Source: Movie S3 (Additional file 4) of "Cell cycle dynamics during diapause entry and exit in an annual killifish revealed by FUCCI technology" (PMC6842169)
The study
The authors made transgenic annual killifish (Nothobranchius furzeri) carrying FUCCI cell cycle reporters under a ubiquitous promoter, and filmed living embryos to follow cell cycle state and cell movement during development. In this fish, epiblast cells become scattered over the yolk before the embryo forms.

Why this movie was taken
It is part of the stage-by-stage description of development after the dispersed phase. One double-FUCCI embryo is shown in one panel. Green (Azami-Green-Geminin) marks nuclei in S/G2/M; red (Kusabira-Orange-Cdt1) marks G1 or G0; cells can also be colourless, or carry both colours. Large, evenly spaced red nuclei belong to the enveloping layer (EVL); epiblast nuclei are smaller. By the general methods, frames are projections of confocal stacks of the top half of the egg (about 500 µm deep), taken every 10 min at 26 °C. The printed day label and clock run from Day 1, 00:00 to Day 3, about 12:48. No scale bar.

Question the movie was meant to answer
How do the arrangement of cells and their cell cycle reporter colours change over this period?

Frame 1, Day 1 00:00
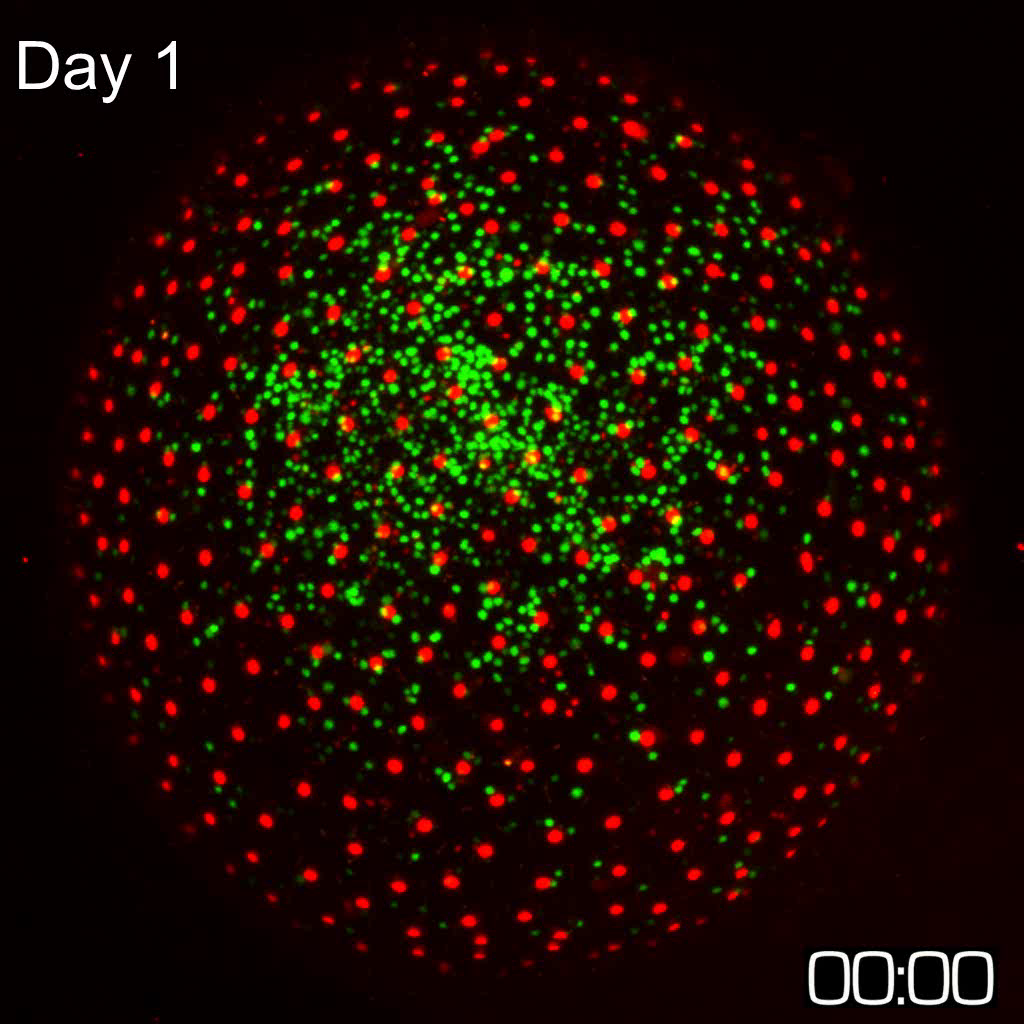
The embryo is a thin population of cells wrapped around a large yolk. Outermost is the EVL, an epithelial cover whose large, evenly spaced nuclei nearly all carry Cdt1 reporter, as expected of cells resting in G1 or G0. Beneath it lie the smaller epiblast cells, which in annual killifish scatter over the yolk and later gather to build the embryo, so dispersal separates epiboly from axis formation (PMC4372997). FUCCI reads their cycle through timed proteolysis: APC/C removes the Geminin reporter from late mitosis through G1, and ubiquitin ligases active in S phase remove the Cdt1 reporter. The movie asks how cell position and cycle state change together after dispersal.

The epiblast already looks partly gathered. Its nuclei are dense over one broad region, with tighter patches inside it, and thin out to scattered cells over the rest of the visible yolk. Reaggregation has probably begun, although one frame cannot show movement. Most visible epiblast nuclei carry Geminin reporter, so this population is largely in S/G2/M and probably cycling with little G1; cells without either reporter would go uncounted. Only a few small nuclei carry Cdt1 reporter. Many apparent double-positive nuclei probably reflect EVL nuclei projected over epiblast nuclei.

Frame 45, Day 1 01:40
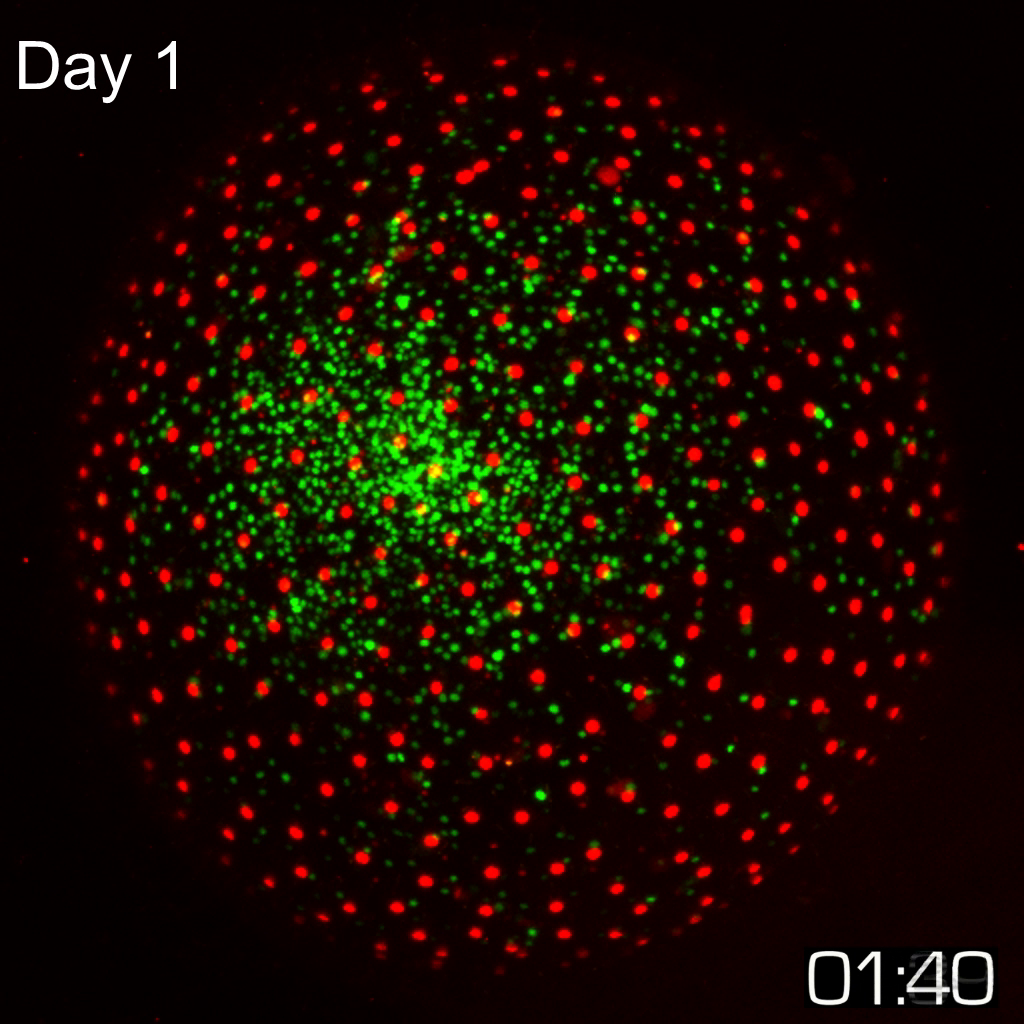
The epiblast is consolidating: the separate tight patches near its centre merge into one denser core, while a small satellite group toward its margin loosens into scattered cells. Early clusters therefore seem to be temporary, and cells probably keep exchanging neighbours as they crawl between the EVL and the yolk, with adhesion holding those that meet in the core. This supports reaggregation, although many cells remain spread around the core.

Not all the movement is migration. EVL nuclei shift together with the core and largely keep their spacing, so the egg or its cover has probably rotated and carried the epiblast along.

Most visible epiblast nuclei still carry Geminin reporter, with no population-wide switch to Cdt1 reporter, so gathering does not yet coincide with widespread G1 arrest. Nuclei in and around the core look smaller and more crowded, perhaps because cells have divided, but tighter packing or greater depth could also explain this. EVL nuclei keep Cdt1 reporter, as expected of a resting cover.

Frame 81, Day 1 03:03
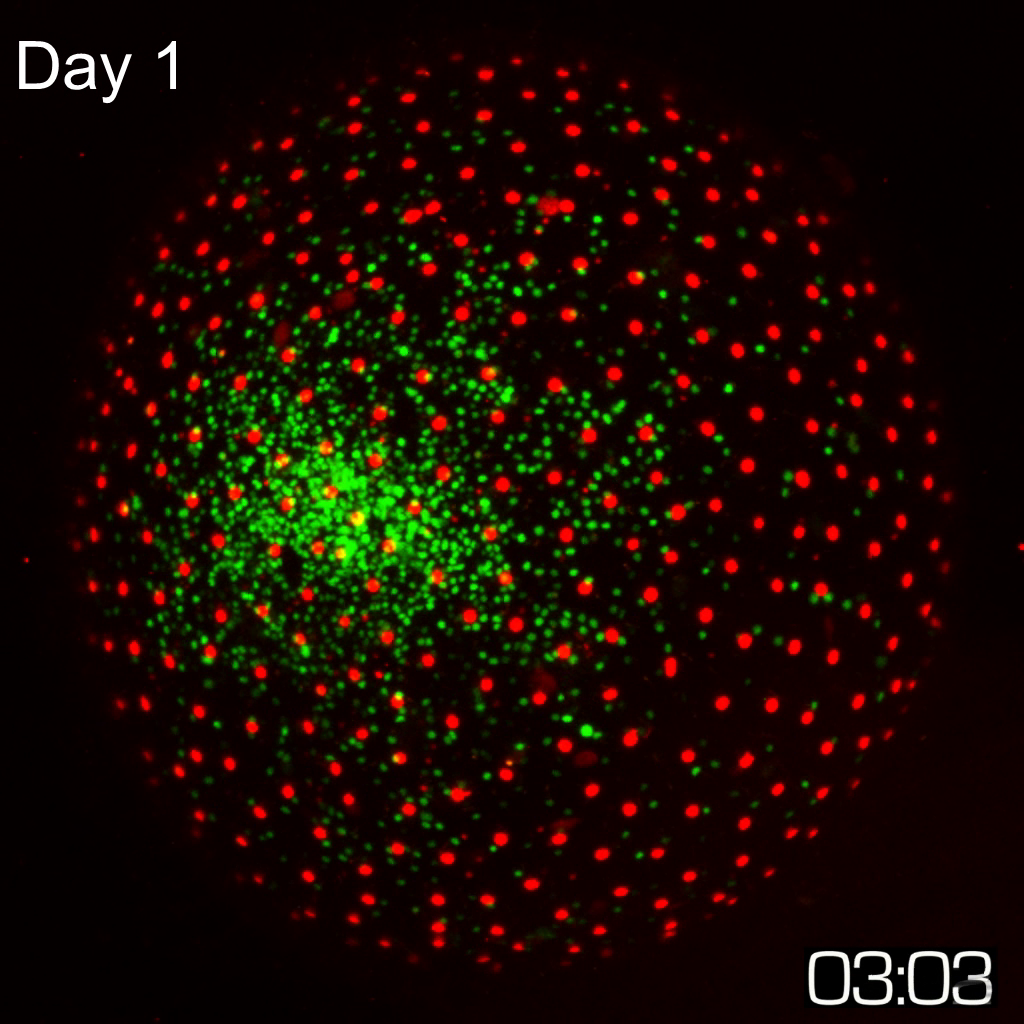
The epiblast keeps condensing: its Geminin-positive nuclei pack into a tighter, brighter core, while those on the side away from the core's nearest egg edge thin out. The core stays beneath roughly the same EVL nuclei as the whole pattern drifts, so its shift is mostly rotation, while the tightening is a change within the epiblast. Cells probably crawl inward and stay through cell-cell adhesion, although division inside the core could add to the crowding.

A few large, faint Cdt1-positive nuclei travel with the EVL. They are probably yolk syncytial nuclei, and if so, their shared motion favours rotation of the whole egg over sliding of its cover.

The Geminin reporter shows no synchronous loss, which suggests cells are cycling out of step with short or scarce G1, as in rapidly proliferating embryonic tissues. Long G2 would look similar, so the reporter alone does not prove fast division. EVL nuclei remain Cdt1-positive.

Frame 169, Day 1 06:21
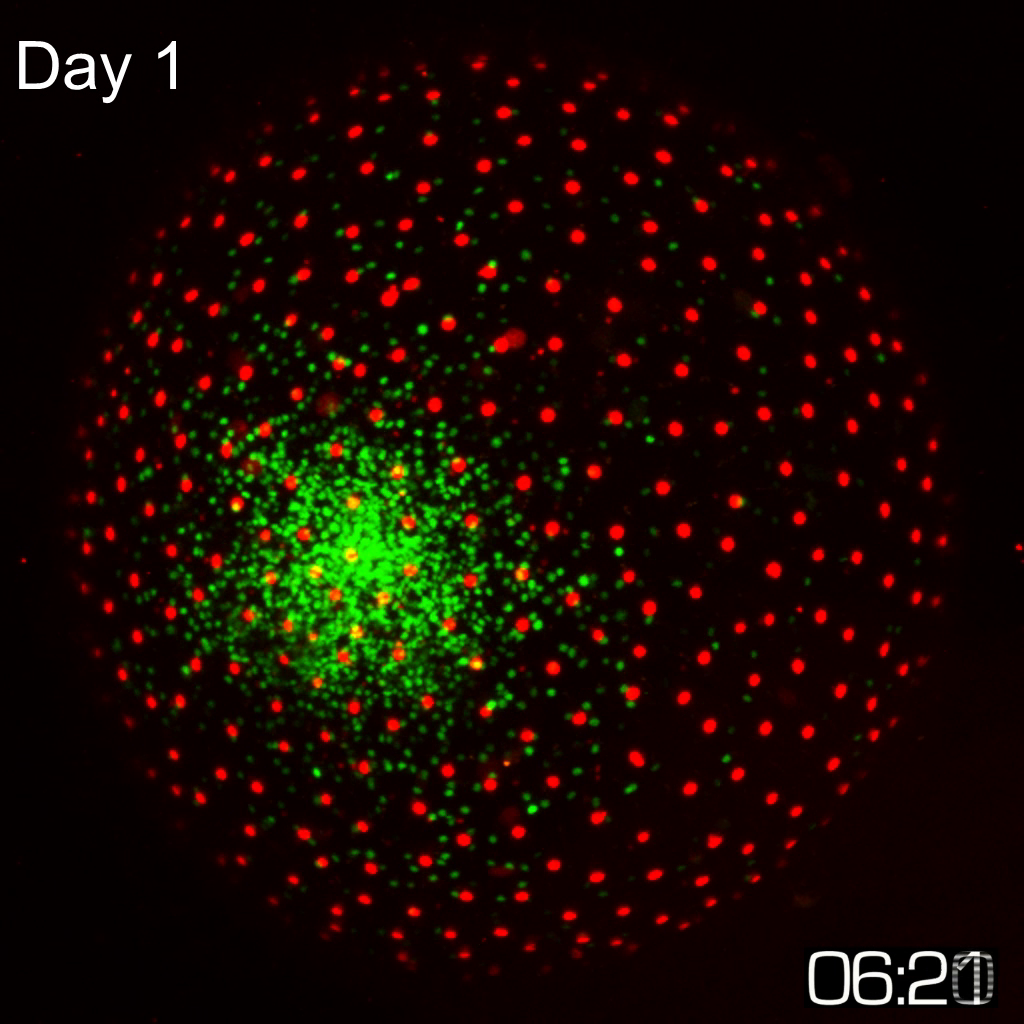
The epiblast gathers from a broad, irregular field into a rounder, compact aggregate. Geminin-positive cells beyond it become much sparser, especially on the side toward the egg's centre, while its heart grows denser. Gradual loss outside with crowding inside fits inward crawling better than division alone. Cells probably pull on one another or follow a local cue, but these reporters show neither adhesion nor guidance.

The EVL again drifts with its nuclear pattern intact, but the core no longer stays beneath the same EVL nuclei, as I noted earlier: its densest part has moved about one nuclear spacing toward the side losing scattered cells. Arrivals from there could shift the centre. One large, faint, probably yolk syncytial nucleus also passes its EVL neighbours, so the layers slide and whole-egg rotation is not the full explanation.

The aggregate remains largely Geminin-positive, so compaction proceeds without a visible population-wide shift into Cdt1-positive G1.

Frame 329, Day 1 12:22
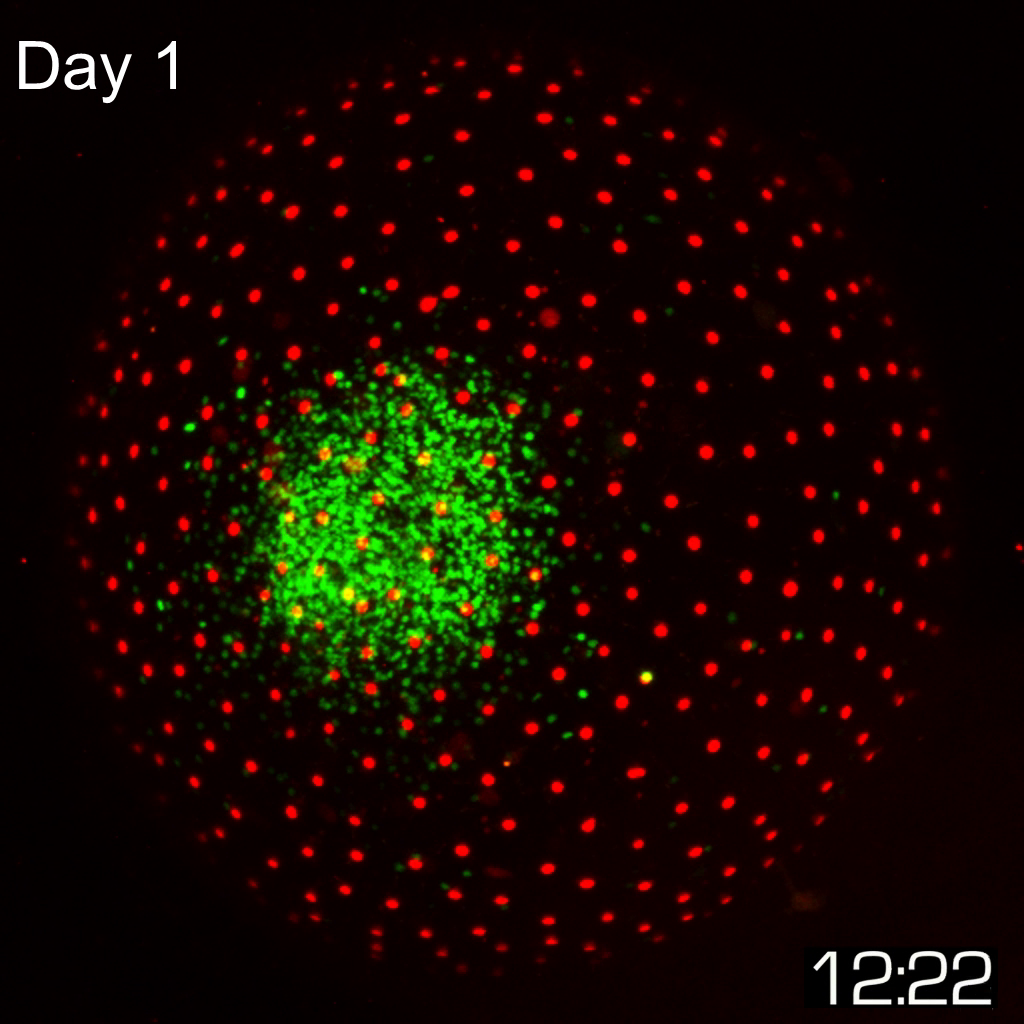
The epiblast turns from a peaked cluster with a loose halo into a broad, more even disc, so gathering continues at the edge while the centre spreads. The dense heart I described was temporary: it stays tight until about 07:20, then loosens from about 08:20, and by 12:22 separate Geminin-positive nuclei fill a rounder aggregate with a clearer margin. Cells probably spread from a piled-up centre into a thinner layer, with adhesion holding the edge, although a projection cannot show thickness.

Few Geminin-positive cells remain elsewhere on the visible yolk. Most have probably joined the aggregate, but some may have died, moved out of view or lost the reporter in G1.

The aggregate stays Geminin-positive without a Cdt1-positive domain, so reorganisation proceeds without visible widespread G1 arrest. One bright double-positive nucleus outside it could be a cell entering S phase, or an epiblast cell beneath an EVL nucleus. The EVL remains Cdt1-positive.

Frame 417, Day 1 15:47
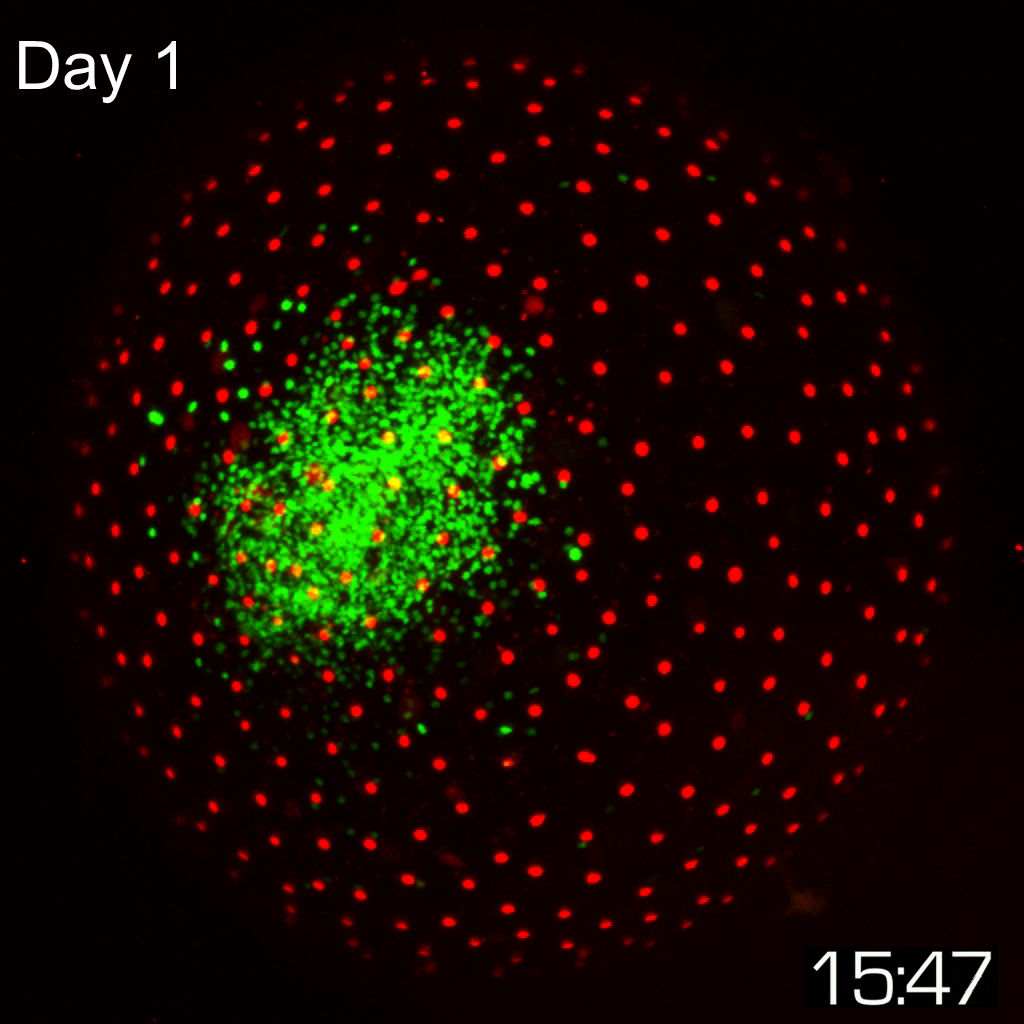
The epiblast aggregate breaks its round symmetry. Until about 13:31 it stays a nearly even disc; from about 14:03 Geminin-positive cells crowd into an off-centre patch, and by 15:47 denser tissue runs as a broad, uneven band through an oval aggregate, with looser cells on both flanks. This may be the first sign of the embryonic axis, with cells converging toward a midline, perhaps while some move inward to form layers. Local division or thickening would look similar in projection, and the earlier dense core was temporary, so the band must persist to support that reading.

The egg's drift reverses during this interval and carries EVL and aggregate together, but the aggregate's elongation exceeds any distortion of the nearby EVL pattern, so rotation alone cannot explain it.

The band stays Geminin-positive, so cells organise without visible widespread G1 arrest. The bright double-positive nucleus noted earlier was probably overlap: an EVL nucleus near its expected position now shows only Cdt1 reporter.

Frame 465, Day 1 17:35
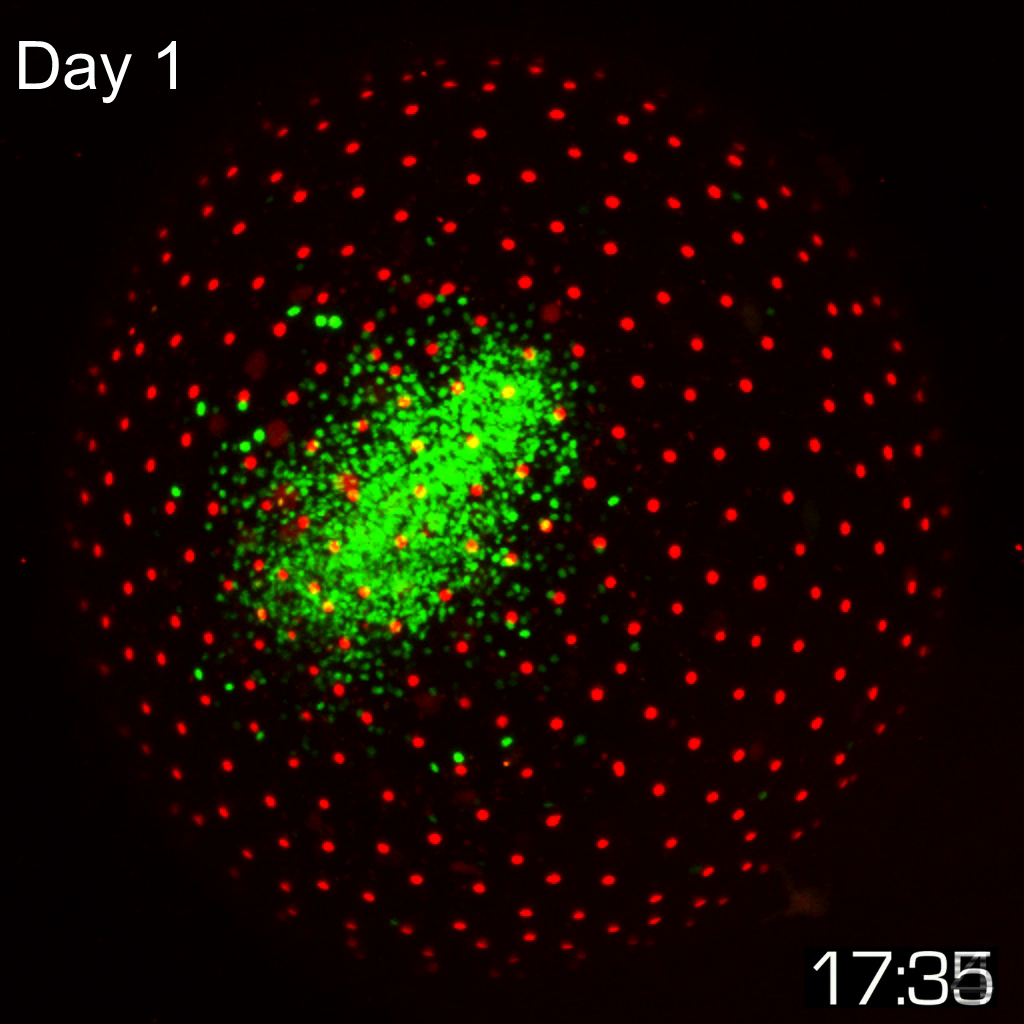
The epiblast is turning its loose disc into a midline, which supports the early-axis reading: the off-centre dense band has persisted and sharpened instead of dispersing like the first core. Geminin-positive cells thin out on both flanks while the band between them narrows, clearly by about 16:56. The dense patch near one end merges into a more continuous strip by 17:35, though that end stays broader and looser than the other.

Relative to the overlying EVL nuclei, both flanks draw inward but the two ends hardly advance. Convergence therefore outpaces elongation so far, and cells probably pile up or form layers at the midline. In other teleosts, cells crawl toward the midline and wedge between neighbours to do this, but individual paths cannot be followed here. Meanwhile EVL and epiblast keep drifting together, so part of the displacement is still rotation.

The band remains Geminin-positive without a Cdt1-positive domain, so the axis seems to assemble from cells largely in S/G2/M, without visible widespread G1 arrest.

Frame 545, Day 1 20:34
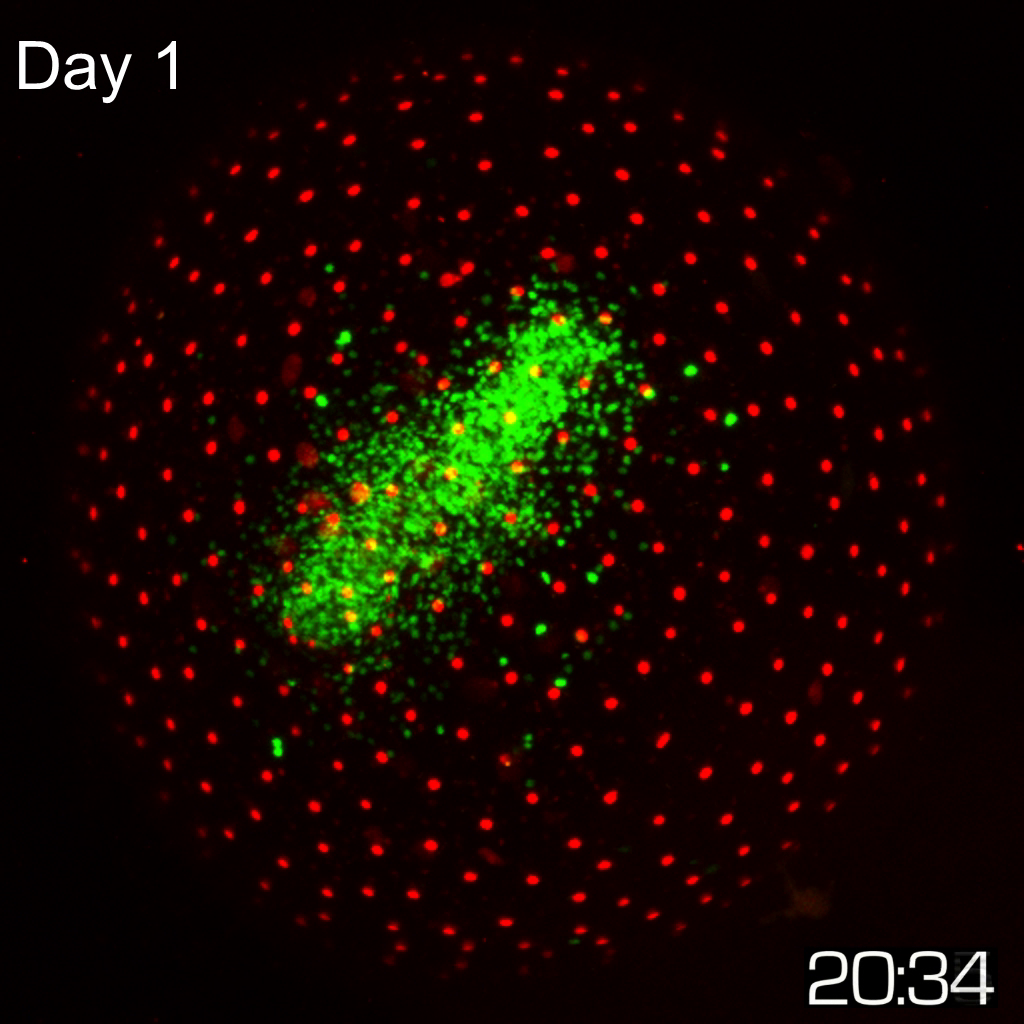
The epiblast axis is now extending as well as converging: the aggregate grows from a broad oval into a slender rod about a tenth longer and a quarter narrower. Measured against the overlying EVL nuclei, its flanks draw in further and, unlike before, the dense end advances about half a nuclear spacing, while the looser end barely moves. Cells wedging between neighbours would produce this coupled change, though oriented division could add length.

The axis also becomes different along its length. One half keeps its dense, Geminin-bright midline, while the strip in the other half loosens from about 19:05, leaving a rounded end of finer, dimmer, crowded nuclei. Those cells may lie deeper, be smaller after division or hold less reporter; which end will be the head is not yet clear.

Not every cell converges. A few larger, bright Geminin-positive cells stay outside, and two on one flank travel away from the axis faster than the EVL drifts, suggesting a separate migratory population.

The axis remains mostly Geminin-positive. Faint Cdt1 signal is beginning to rise in its looser half by 20:34, partly from large, probably yolk syncytial nuclei and partly from a fine-grained haze that could be small axis cells.

